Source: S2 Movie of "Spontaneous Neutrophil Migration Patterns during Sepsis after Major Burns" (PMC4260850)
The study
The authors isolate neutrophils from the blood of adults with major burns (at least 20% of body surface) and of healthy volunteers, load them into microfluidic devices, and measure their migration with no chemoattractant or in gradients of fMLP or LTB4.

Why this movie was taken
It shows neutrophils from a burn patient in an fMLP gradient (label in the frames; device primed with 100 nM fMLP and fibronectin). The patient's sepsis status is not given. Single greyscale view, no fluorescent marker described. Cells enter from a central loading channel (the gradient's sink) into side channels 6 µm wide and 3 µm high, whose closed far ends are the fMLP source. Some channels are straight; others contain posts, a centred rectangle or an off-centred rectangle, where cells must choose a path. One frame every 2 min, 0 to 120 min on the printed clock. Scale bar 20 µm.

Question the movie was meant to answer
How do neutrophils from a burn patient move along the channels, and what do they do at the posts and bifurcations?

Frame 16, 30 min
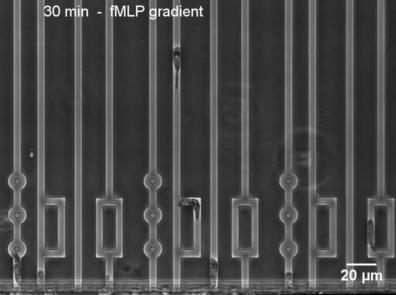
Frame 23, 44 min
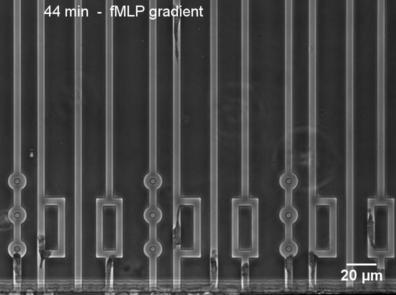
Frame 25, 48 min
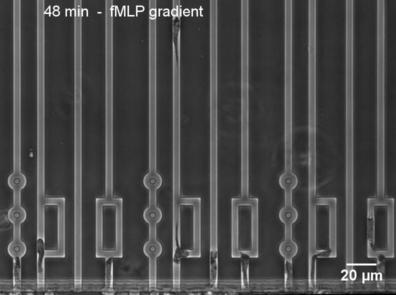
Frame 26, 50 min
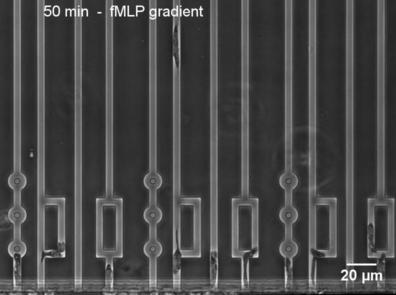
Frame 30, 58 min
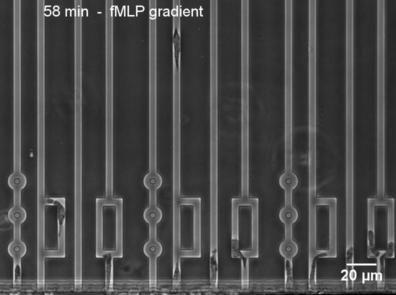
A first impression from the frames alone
Two neutrophils circulate in the same sense: up the detour, down the direct arm, then toward the detour again. Seen: both cells that complete a detour turn down the direct arm (34 and 62 min) instead of up toward the source. Both then probe the detour's lower arm (48 and 76 min). The first-rectangle cell starts a second loop by 84 min, and a cell in the second rectangle, perhaps the same one as before, re-enters the detour by about 74 min. Local polarity loss alone would not require a repeated sense of rotation. Inference: the established front may persist and avoid its own rear, follow its own adhesive or chemical trail, or read a gradient inverted locally by attractant depletion. Only two cells support this, and each second loop is incomplete.

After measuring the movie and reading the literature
Looping neutrophils turned down; neither finished second lap
Two of two white blood cells from a burn patient that went the long way round a small loop turned back down at the far fork, but neither finished a second lap, and their shared direction of turning follows from the layout of the channels.

A neutrophil entering an off-centred rectangle can climb a direct arm or a longer detour. The first reader saw two patient cells take the detour, turn down the direct arm and head for the detour again, and proposed a persistent sense of rotation. The decisive tests cannot be run here: there is no fMLP tracer, no polarity or trail label, and no mirror-image detour.

The turns are real. The device does not drift, and 2 of 2 detour completers go down at the upper junction, at about 34 and 62-66 min, then probe the detour's lower arm.

Continued circulation is not there: 0 of 2 finish a second lap. The first cell had begun by trying the direct arm. After its lap it tried the detour, the stem, then the detour again from 82 min, but retreated from 102 min and ended pointing down the stem. The second made a brief probe and left down the stem; a cell entering at 72 min may be the same one, and it never got far past the corner.

A shared sense needs no special cause. A cell that climbed the detour and turns down can rotate only one way, so the two cells share one binary outcome, with a one-in-four chance if up and down are equally likely. In the patient movie without chemoattractant, the only detour completer goes up. In the healthy fMLP movie no cell completes an off-centred detour, although one cell backtracks in a centred rectangle.

At the upper junction, the first cell lies astride both ways at 64 min, and by 66 min the upper lobe is gone; the second only touches the upward side at 32 min. This resembles competing fronts in HL60 cells at forks and a rear that resists reversal. But the first cell's downward lobe came before its upward one, the cell that exits up in the other movie also seems to straddle the junction, and frames are two minutes apart. The mechanism is inference.

Gradient distortion stays open: neutrophils in narrow channels disturb gradients, and a stalled cell lies above the second rectangle, though none is in view above the first. Trail following is weak, since the first cell backed out of a path it had used.

The paper already says that a large fraction of patient neutrophils loop inside the rectangle and tabulates a lower mean directionality. What is left is a two-cell description of junction choices.

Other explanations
1. Local gradient flattened or inverted by depletion or channel obstruction, about 18%. For: neutrophils in 5x5 um channels disturb the gradient behind them; a leading cell stalls near the top of the second rectangle's channel. Against: no cell in view above the first rectangle (1 of 2 channels only); no tracer; cells outside the view cannot be excluded.
2. Loss of fMLP response or retrotaxis, about 7%. For: the paper says patient cells lose directionality and exit. Against: renewed climbing and upward lobes.
3. Following its own trail, about 3%. For: thin processes lie along the route. Against: first cell backs out of a detour it had already used; processes retract and change, as cell body would; no label.
4. Intrinsic handedness or preferred rotation sense, about 1%. Against: sense is forced by geometry; no mirror detour.
5. Imaging artefact, under 1%: no drift, large continuous cell bodies.

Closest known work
Nearest: PMC4260850 (source, opened) reports looping of patient neutrophils in this rectangle. Left over as new: only a two-cell description of junction choices, with no tested mechanism.
PMC10150694 (opened, passages): HL60 fronts split at symmetric forks and commit late. Same kind of junction behaviour; different cells, geometry and resolution.
PMC8595366 (opened, passages): strong rear refractory to new inputs in straight channels; no loops.
PMC7220926 (opened, passages): neutrophils in narrow branches disturb gradient and hydraulic resistance and steer followers; supports rival 1; not re-circulation.
PMC5789854 (opened, passages): human neutrophils under fMLF do not always take the shortest maze route; no rotation analysis in passages read.
PMC8653704 (opened, passages): review describing retrotaxis in an inverted U-shaped channel; cites PMC6258301 (oscillation and retrotaxis under confinement), which could not be opened.
PMC2912851 (search abstract only): slower burn neutrophils.

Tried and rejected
Results against the reader: second laps 0 of 2; S3 completer exits up (1 of 1); retreat after frame 51; exit down the stem before re-entry.
Results against my own reading: in the first rectangle the downward lobe precedes the upward lobe; in the second the upward contact is small; the S3 cell that exits UP also appears by eye to straddle the junction at frame 18, so a split does not by itself mark a wrong turn; the retreat shows that polarity is not rigidly persistent.
Third off-centred rectangle, main movie: lower-junction probes only, no completed detour. Healthy looping is not absent from every maze: in S1 a cell in a CENTRED rectangle goes back down an arm in frames 1-16, so backtracking is not confined to patients.
Measurement limits: isolated full-length extents of 51 px late in the first rectangle are background brightening and were discarded; S3 stem values are nan and S3 lower-arm values start high, so S3 was judged from images plus the above-junction signal. Positive control: the directly ascending cell of the second rectangle is detected above the junction at frames 4-9. One guessed literature id was unrelated.

